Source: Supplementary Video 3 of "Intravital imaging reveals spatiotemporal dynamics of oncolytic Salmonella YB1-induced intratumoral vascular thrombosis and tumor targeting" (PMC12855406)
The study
The authors implant human MDA-MB-231 breast cancer cells (nuclear tdTomato) under a dorsal skin-fold window chamber in nude mice, inject EGFP-labelled YB1, a Salmonella engineered to survive only in low oxygen, into the bloodstream, and film bacteria, tumour and vessels in the living animal.

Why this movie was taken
It is an example of a tortuous, disordered region of tumour vessels that the authors call a "Maze Structure". A single green fluorescence view is shown, with black borders; green small spots can be EGFP-YB1, and the tissue also gives a diffuse green background. The red tumour-cell channel is not shown. The text discusses it with the early phase, within about 30 min of intravenous injection of 5×10^7 cfu. Nikon inverted microscope. No clock or scale bar is printed; frame interval and exact time after injection are not given. Many frames are duplicates (about 394 distinct of 1199).

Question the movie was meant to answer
How do the bacteria and the blood flow behave over time in this type of tumour vessel region?

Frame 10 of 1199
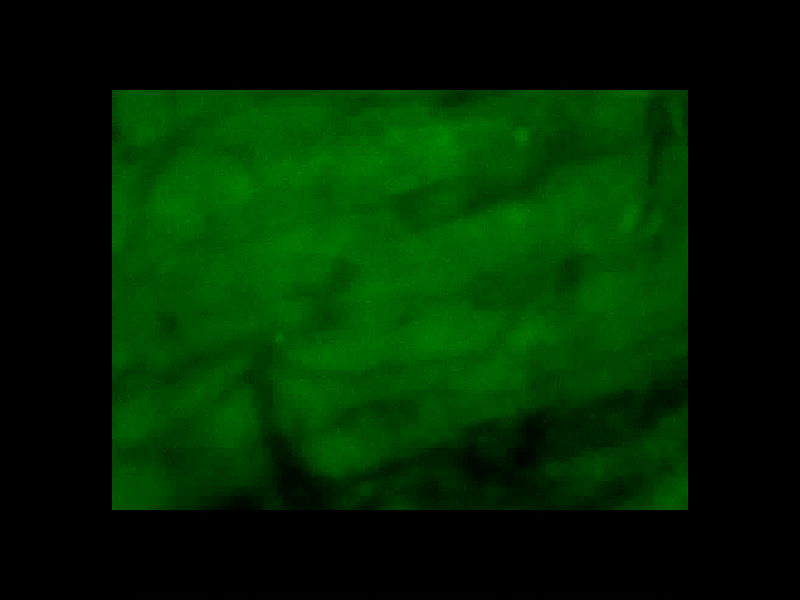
This is a living breast tumour fed by vessels it induced in the mouse's skin. In normal tissue, arterioles feed capillaries that drain into venules, so pressure falls steadily and blood moves one way. In tumours generally, excess VEGF signalling builds leaky, irregular vessels with loops and dead ends, where small pressure differences can leave flow slow, stalled or even reversed. Blood carries YB1 in passively, so each EGFP-labelled bacterium doubles as a flow tracer until it sticks to endothelium, lodges in a narrow segment or is taken up by a phagocyte. YB1 needs low oxygen to survive, and sluggish, poorly oxygenated vessels could favour both its arrest and its persistence; the movie can test the arrest.

At this point the tissue gives a diffuse glow crossed by dark, branching bands of uneven width, which are probably blood-filled vessels, because haemoglobin absorbs the light and plasma adds little fluorescence. A broad trunk joins a narrower upright branch, and thinner channels wander between tissue islands, fitting a maze-like network. Only a few compact spots stand out, one beside the tip of that branch and others near the upper vessels; these may be YB1 or autofluorescent cells. The bacterial load looks low, and one frame cannot show whether blood is moving.

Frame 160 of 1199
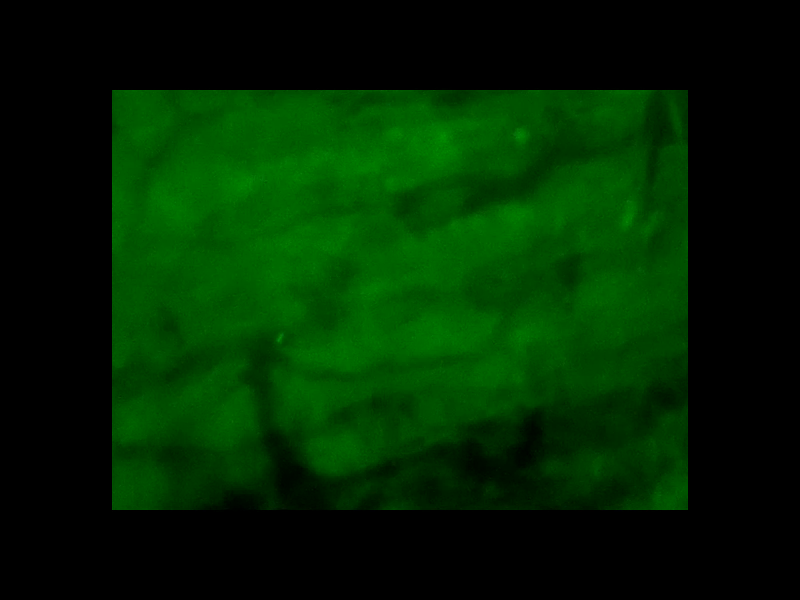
Blood is delivering YB1 through this region while one probable bacterium is held. The spot beside the tip of the upright branch keeps its place throughout and now resolves as a short rod, which favours a bacterium over an autofluorescent cell. It is probably stuck to endothelium or wedged in a narrow segment, because free blood flow would have carried it away. By contrast, a passing bacterium crosses the mid-tissue between frames 35 and 45, heading away from the branch along a path where hardly any vessel is visible, so some channels probably carry plasma with few red cells. Another travels into the upper vessel's blunt end between 109 and 111. The larger fixed spots near the upper vessels remain ambiguous.

Red cells fill and desert a small vessel. In the channel edging the rounded tissue island, the haemoglobin-dark column extends by about 35, withdraws back toward its origin from about 65 to 100, and advances again from about 118. An end that travels along the vessel means red cells are moving, which a focus change would not produce. Local pressure there is probably low and unsteady.

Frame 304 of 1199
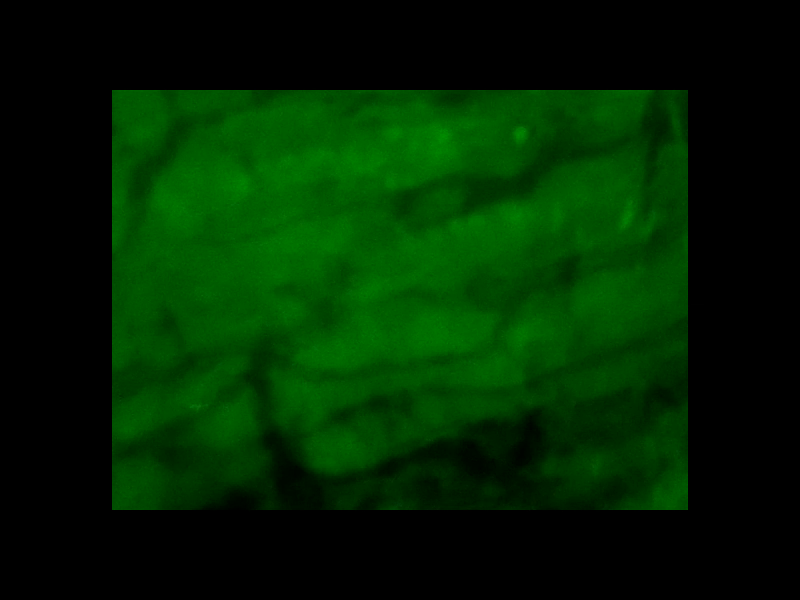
Blood flow reverses in the narrow channel that continues from the upper vessel's blunt end, and a single YB1 records it. The bacterium enters at about frame 205, moves toward the upper vessel, halts near the blunt end at about 217, then retraces its path and leaves the other way by about 269. Red-cell patterns in the same channel turn round with it, so the flow carried it. The "blunt end" is therefore an open connection. Meanwhile, a second bacterium runs from the branch tip along the thin channel to its bend and upward (217–235), so neighbouring channels flow independently.

The arrest at the branch tip proves reversible, so "stuck" should be softened to temporary retention. The rod leaves its place at about 239, wanders around the junction just below the tip, faint at times, and is back by 273, slightly displaced and more upright. At about 283 it leaves again and drifts down the side channel beside the branch, where it lies at 304. Because it stays visible through most of this path, one bacterium is the best reading. Weak, unsteady flow at the junction would explain it; its own motility could contribute.

After about 160, red-cell patterns stream through the channel edging the rounded island, so it is now perfused more steadily.

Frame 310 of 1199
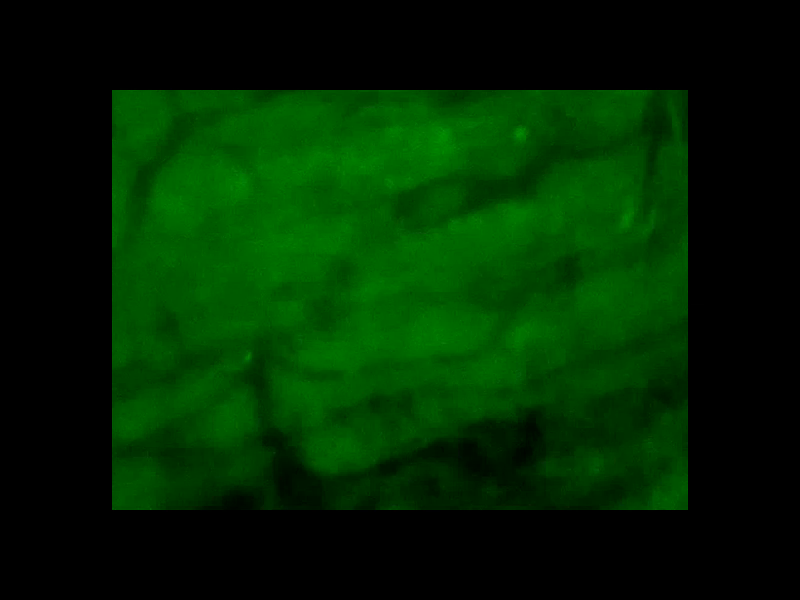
A YB1 lies at the junction beside the upright branch, just short of the niche at the tip, so the niche itself is not reoccupied. At 304 the former resident was already some way down the side channel, and at 310 the short rod sits closer to the branch than that, below and beside the niche rather than in it. Recording breaks off between the two views, with a blank frame at 307, so the gap is unknown. The same bacterium may have been carried back, or a new one may have arrived; no flow reversal can be inferred across the break.

The field and the main vessels line up exactly across the gap, so this is the same site and the pause may have been short. The thin channels look fainter, but the coarser compression at the restart makes a loss of red-cell filling uncertain.

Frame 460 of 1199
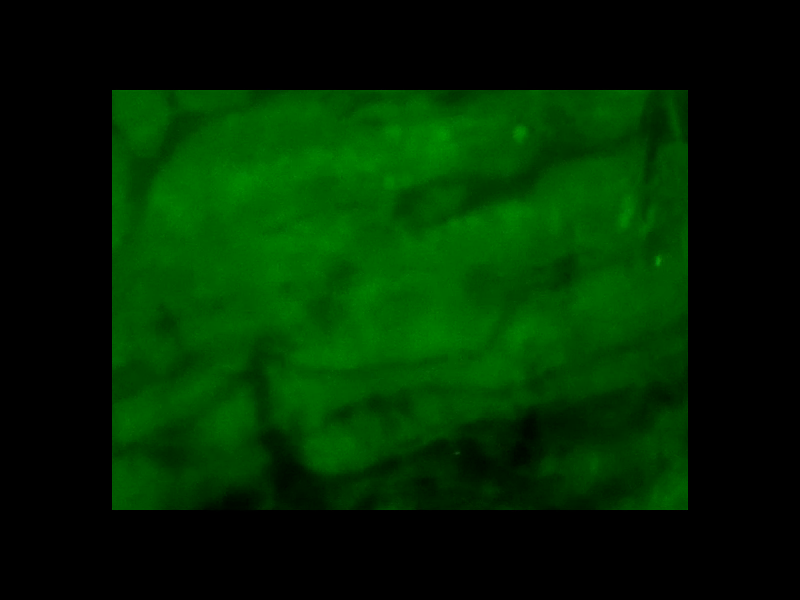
Blood carries YB1 past the branch tip instead of leaving it there. The bacterium at the junction passes the empty niche and moves along the thin channel away from the branch, pausing near its middle at about 321–327 before going on toward the bend at 331. A small spot is then held near that bend until about 353, moves up it at 355–357, and a spot rests in the mid-tissue at about 367–375. This may be one bacterium advancing in steps, with halts between. The niche stays empty through 460.

Other bacteria can now be given directions. One streaks from the upper vessel's blunt end along that vessel at 405–411, and one drifts along the trunk away from the branch from about 441. A brighter rod appears beyond the tapering right-hand vessel at 437 and shifts back and forth over a short distance through 460, so it is held locally but not fixed.

Flow is still unsteady. Red-cell patterns in the narrow continuation of the upper vessel drift away from that vessel, slow, and come almost to a standstill by about 460. The channel edging the rounded island is dark at 435 and faint at 460. The larger vessels hold their layout.

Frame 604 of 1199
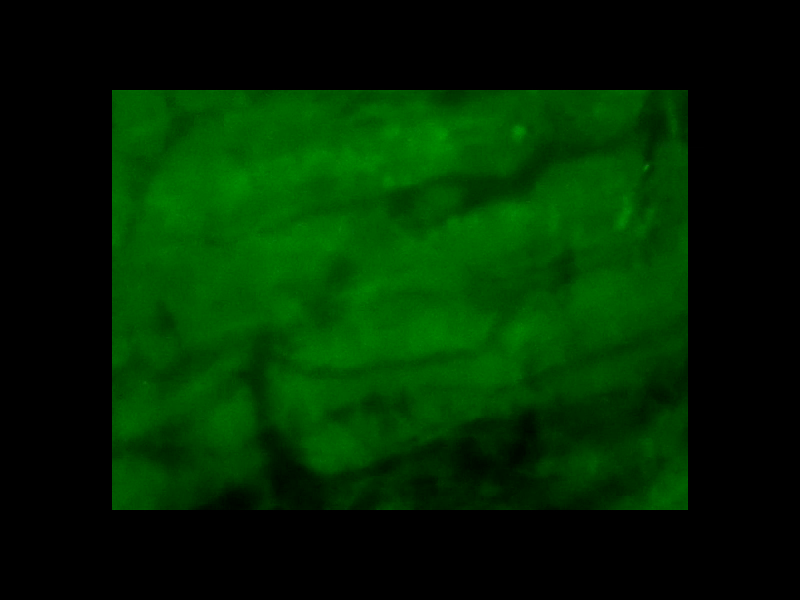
Blood in the trunk carries YB1 slowly in one direction, away from the upright branch. A small spot moves steadily along the trunk from 460, pauses at about 485–491, moves on, and slows again before it is lost after about 537. This ordered path is one drifting bacterium.

Near the tapering right-hand vessel, one bacterium shuttles. The rod beyond the vessel's tip moves back and forth several times between 460 and 535, then passes the tip at about 539–545 and climbs into the vessel with one step back at 555–559. It settles farther up by about 573 and has slipped down a little by 601. Because it is seen at most steps, a relay of several bacteria is unlikely. Oscillating flow could push it, but the red cells beside it in the vessel do not visibly shift with it, so its own motility or hopping between wall contacts is also possible.

Flow resumes in the narrow continuation of the upper vessel: after a near-standstill until about 490, red-cell patterns move away from the upper vessel again. Patterns also stream through the thin channel from the branch tip and the one edging the rounded island, so their brief darkening and fading is passing red cells, not focus.

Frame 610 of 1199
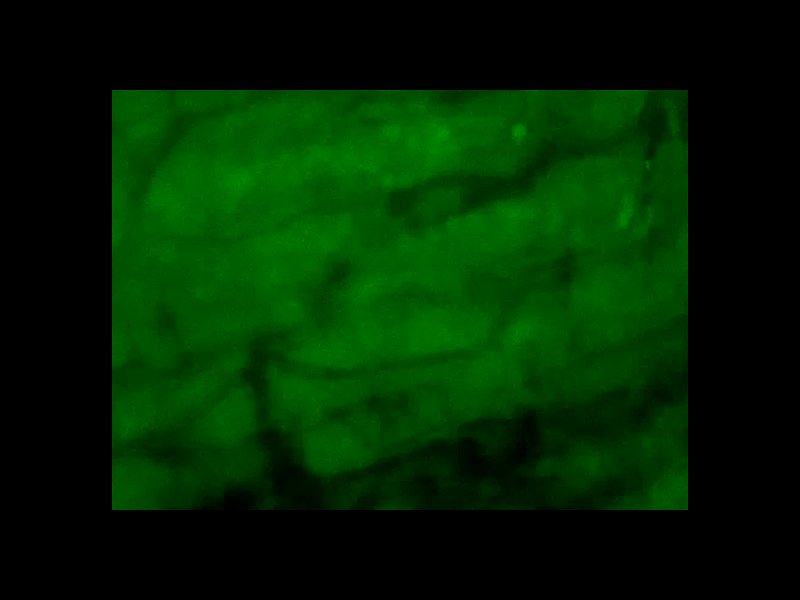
YB1 in the right-hand vessel is still held: the small spot present at 604 is at nearly the same place at 610. A blank frame at 607 separates the two recordings and the gap is unknown, but the field lines up exactly and the same rod is probably still there. Freely moving blood would probably have carried it off, so weak flow or contact with the wall is likely. It looks fainter at 610, which could mean a tilt, but the restart frame's coarser compression also weakens small spots. For the same reason, the loss of a tiny speck beside the upright branch cannot be counted as a bacterium moving on. The branch-tip niche still shows no rod.

The channel edging the rounded island is more distinct again and the upright branch looks darker toward its tip, so red cells may fill both better, although this cannot be timed across the break. The thin extension from the upper vessel persists. The larger vessels keep their layout.

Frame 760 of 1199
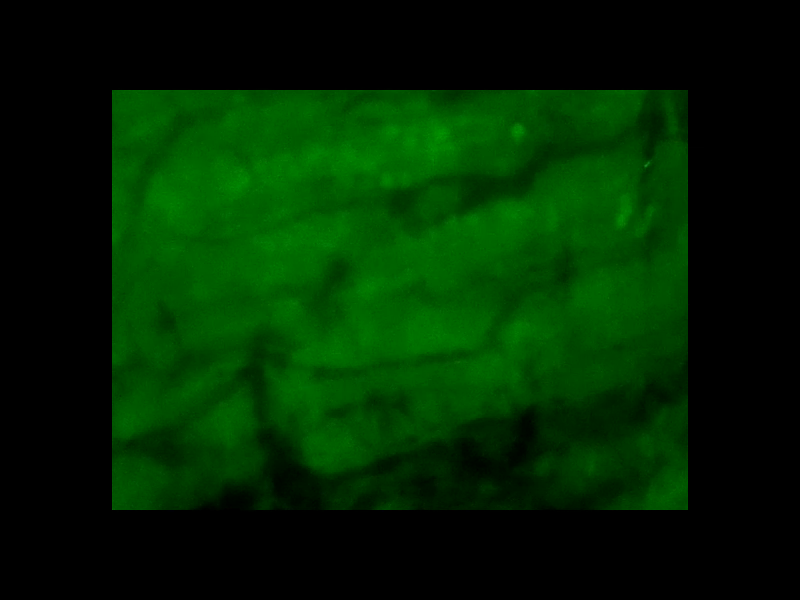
YB1 in the right-hand vessel is retained but not immobilised. The spot resolves as a short rod that moves in steps: up the vessel and down again before 620, up at about 653, down at 669, up by 675 and again by 693, where it stays until it drops and tilts between 747 and 760. Each move is about a body length or less, and the rod is followed through nearly all of them, so this is one bacterium. A loose anchor nudged by weak flow would explain it, but the red cells beside it do not visibly shift in step, so its own motility cannot be excluded.

Elsewhere, blood still carries bacteria through. One drifts down the side channel beside the upright branch at about 617–623. Others pass the vessel at the tissue's far edge, where one runs up its length within a few frames at 711–717. The branch-tip niche stays empty.

Flow is steadier than before. Red-cell patterns stream away from the branch through the thin channel, away from the upper vessel through its continuation, and through the channel edging the rounded island. Their coming and going therefore reflects passing clusters of red cells and plasma.

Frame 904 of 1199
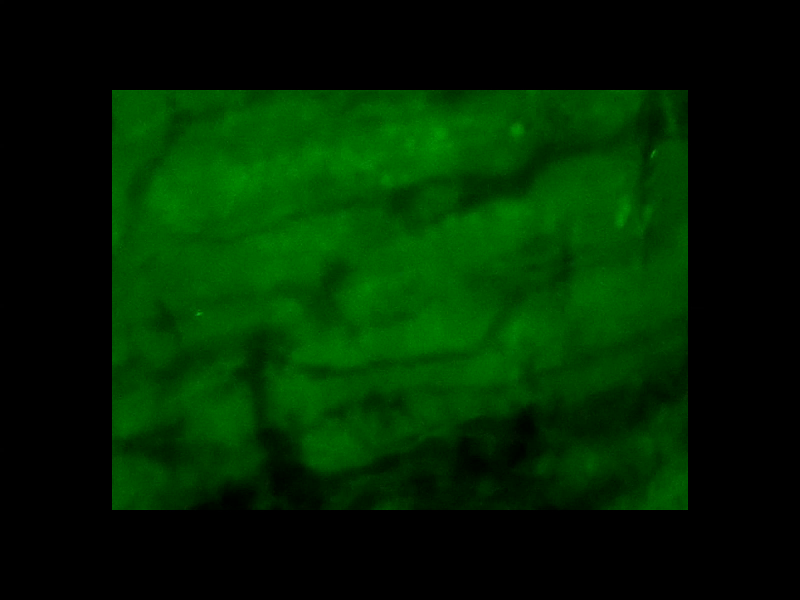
A burst of YB1 crosses the region by three separate routes. The first bacterium leaves the upper vessel at about 803 and runs through its narrow continuation to the far edge of the tissue by 833, confirming that this channel is open and drains away from the upper vessel. A second arrives along the diagonal channel at 799 and stops above the branch tip at about 809. A third appears at the junction at 829, passes close to the old niche without stopping, runs the length of the thin channel and turns up its bend by 857. The spots seen near the tip and at the bend are therefore one cell.

The bacterium above the tip is held from about 809 to 855 while its tilt changes. It then creeps along the channel, becomes faint between about 877 and 887, and shows at successive points farther along from 889 to 904. Release into slow onward flow is the best reading, so retention here is reversible.

The right-hand rod, by contrast, moves up its vessel at 767–777 and then holds one place through 904, suggesting firmer contact or stalled flow. Red-cell patterns keep streaming through the thin channels, so the fading of the diagonal channel by 904 is probably passing plasma.

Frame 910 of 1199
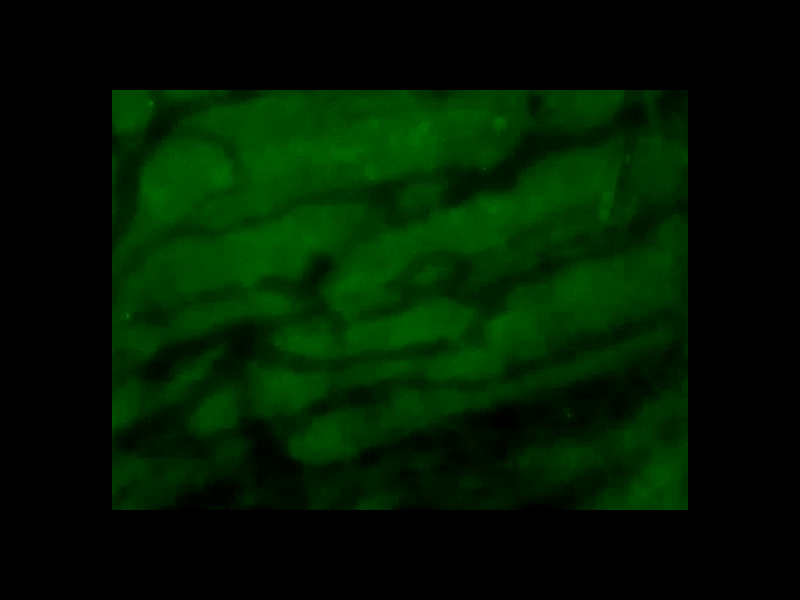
Many more of the small channels now look packed with red cells, but this is a different recording: a blank frame at 907 separates the two, and the field has shifted and dimmed. The change therefore cannot be timed as sudden refilling, and how long the gap lasted is unknown. The matching large vessels and fixed spots identify the site. Haemoglobin-dark bands now join into a network: the upper vessel runs on across the tissue, the channel edging the rounded island is distinct along its whole length, and a branching channel loops around a small mid-tissue island that was barely outlined before. Paths that looked faint were present all along but held fewer red cells. A fixed autofluorescent spot is about as sharply focused as before, so a different focal depth is unlikely to be the whole explanation.

Faint spots lie in the vessel at the tissue's corner, at the edge of the upper vessel, at the far edge and in the trunk. They may be YB1, and one view cannot show whether they move. The right-hand rod is not at its former tissue position, where only a faint speck lies lower down. Across the break, neither its release nor onward travel of the 904 bacterium can be claimed.

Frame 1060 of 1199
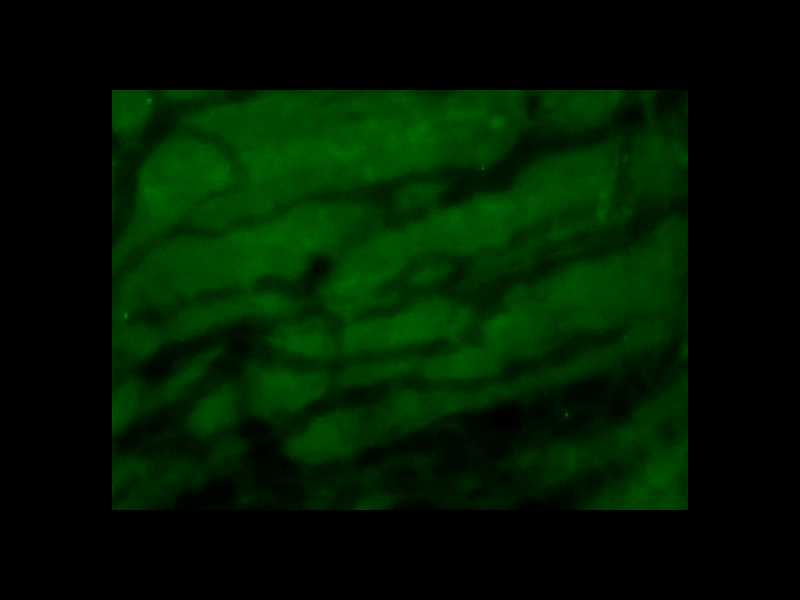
Blood in most of this network now appears nearly still. The channels that streamed with red-cell patterns in the earlier recordings hold steady dark columns, and almost no spot travels, whereas bacteria crossed repeatedly before. Red cells packed into vessels without visible movement suggest stasis, although very uniform fast flow could hide motion. Several YB1 look retained within it: spots in the corner vessel, at the edge of the upper vessel, at the far edge and in the trunk keep their places relative to the tissue. Stalled flow alone could hold them; endothelial contact or uptake by phagocytes could too, and a fixed autofluorescent cell remains possible for any one.

The exception is the narrow vessel just above the trunk. From about frame 950 its haemoglobin-dark column shortens steadily from one end, so red cells are draining back, or plasma is entering behind them. A faint spot lies just beyond the column's end at about 985–995 and again just beyond its new end at 1060. One YB1 drawn back with the retreating column explains both more simply than two bacteria, though it is not clear between them.

The large vessels keep their layout.

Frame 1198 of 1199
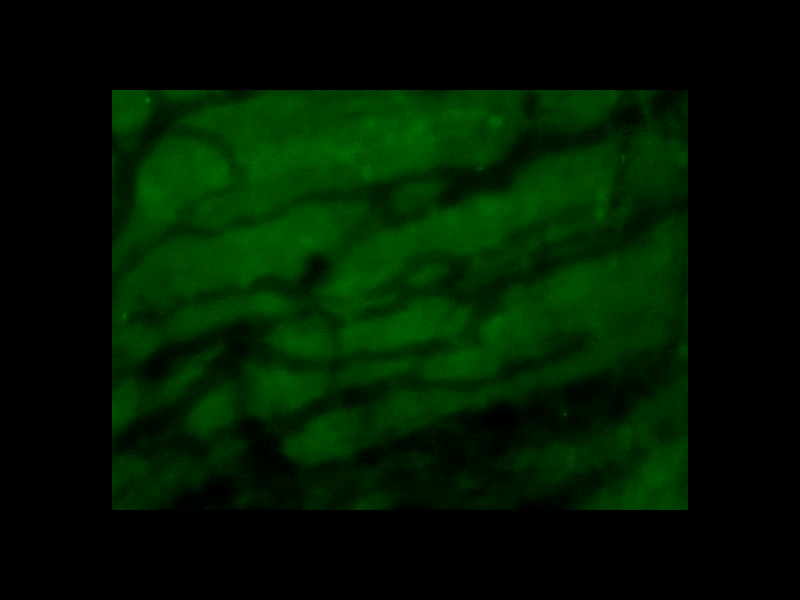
Blood in the narrow vessel above the trunk keeps withdrawing slowly, and a YB1 travels with it. The haemoglobin-dark column shortens from the same end at a steady rate, ending well inside the tissue by 1198. The spot at its end is seen farther along in the same direction at about 1093–1115, still just beyond the retreating red cells, and is then lost from view by 1129. One bacterium carried with the blood is the simplest reading. Red cells are probably draining back under a weak pressure difference, though plasma entering from the far end could push the column the same way.

Elsewhere the blood still looks almost motionless. The spots in the corner vessel, at the upper vessel's edge, at the far edge and in the trunk hold their places, some dimming, and no other bacterium is seen travelling. The larger vessels look unchanged. Retained bacteria in this recording therefore sit in a network with little visible flow, so stalled blood may be enough to keep them there. What holds them, and whether they enter tissue, is not shown.

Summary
Tumour vessels carry YB1 in the blood, and haemoglobin-dark bands outline a branching network. The movie joins four recordings of one site, separated by blank frames at 307, 607 and 907. In the first three, bacteria pass repeatedly and red-cell patterns stream through the thin channels. One YB1 moves toward the upper vessel through its narrow continuation, halts and reverses (205–269). One drifts along the trunk (441–537), and three cross by different routes at 799–904. Others are held loosely. A rod beside the upright branch's tip stays until about 239, wanders and returns by 273, then leaves down a side channel at 283–304. Another, near and then inside the right-hand vessel, shuttles from 437 to about 777, then stays put through 904.

In the fourth recording (909–1198), many more channels are packed with red cells, blood looks nearly still and several spots keep their places. One blood column above the trunk retracts steadily from about 950, with a probable YB1 at its end. Large vessels keep their layout throughout.

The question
The movie answers this largely for this site. YB1 shows transit, loose and reversible retention, and lasting retention (777–904; 909–1198). Blood flow is uneven in space and time. The channel edging the rounded island fills, empties and refills between 10 and 160, with a travelling red-cell front. The upper vessel's continuation reverses at about 217, shown by both a bacterium and the red cells, and nearly stalls at about 445–490. Meanwhile, bacteria followed along the thin channel from the branch tip all run away from the branch. In the last recording most flow has probably stopped. Without a clock or scale bar, speeds and the gaps between recordings are unknown, so that stop cannot be timed or linked to the bacteria. Nothing here shows what holds them, whether they leave vessels, or how ordinary vessels compare.

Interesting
First, neighbouring channels behave independently: one reverses while another carries a bacterium steadily (217–235). I am confident of this. It suggests that small pressure differences set direction locally. Labelled red cells with flow mapping would test it.

Second, the right-hand rod moves in steps while the red cells beside it show no matching shift. It may be tethered and nudged by weak flow, or moving itself. My confidence that it is one bacterium is high, but the cause is open. Non-flagellated YB1 and inert beads, imaged faster, would separate these.

Third, the last recording pairs packed, nearly still blood with spots that do not move. Stasis could retain bacteria without adhesion. In other tumours in mice, intravenous Salmonella was followed by a strong influx of blood within hours (PMC2724709), but this movie cannot say whether YB1 caused the change here. An uninjected control and a timed series, with endothelial and phagocyte labels, would tell cause from coincidence.

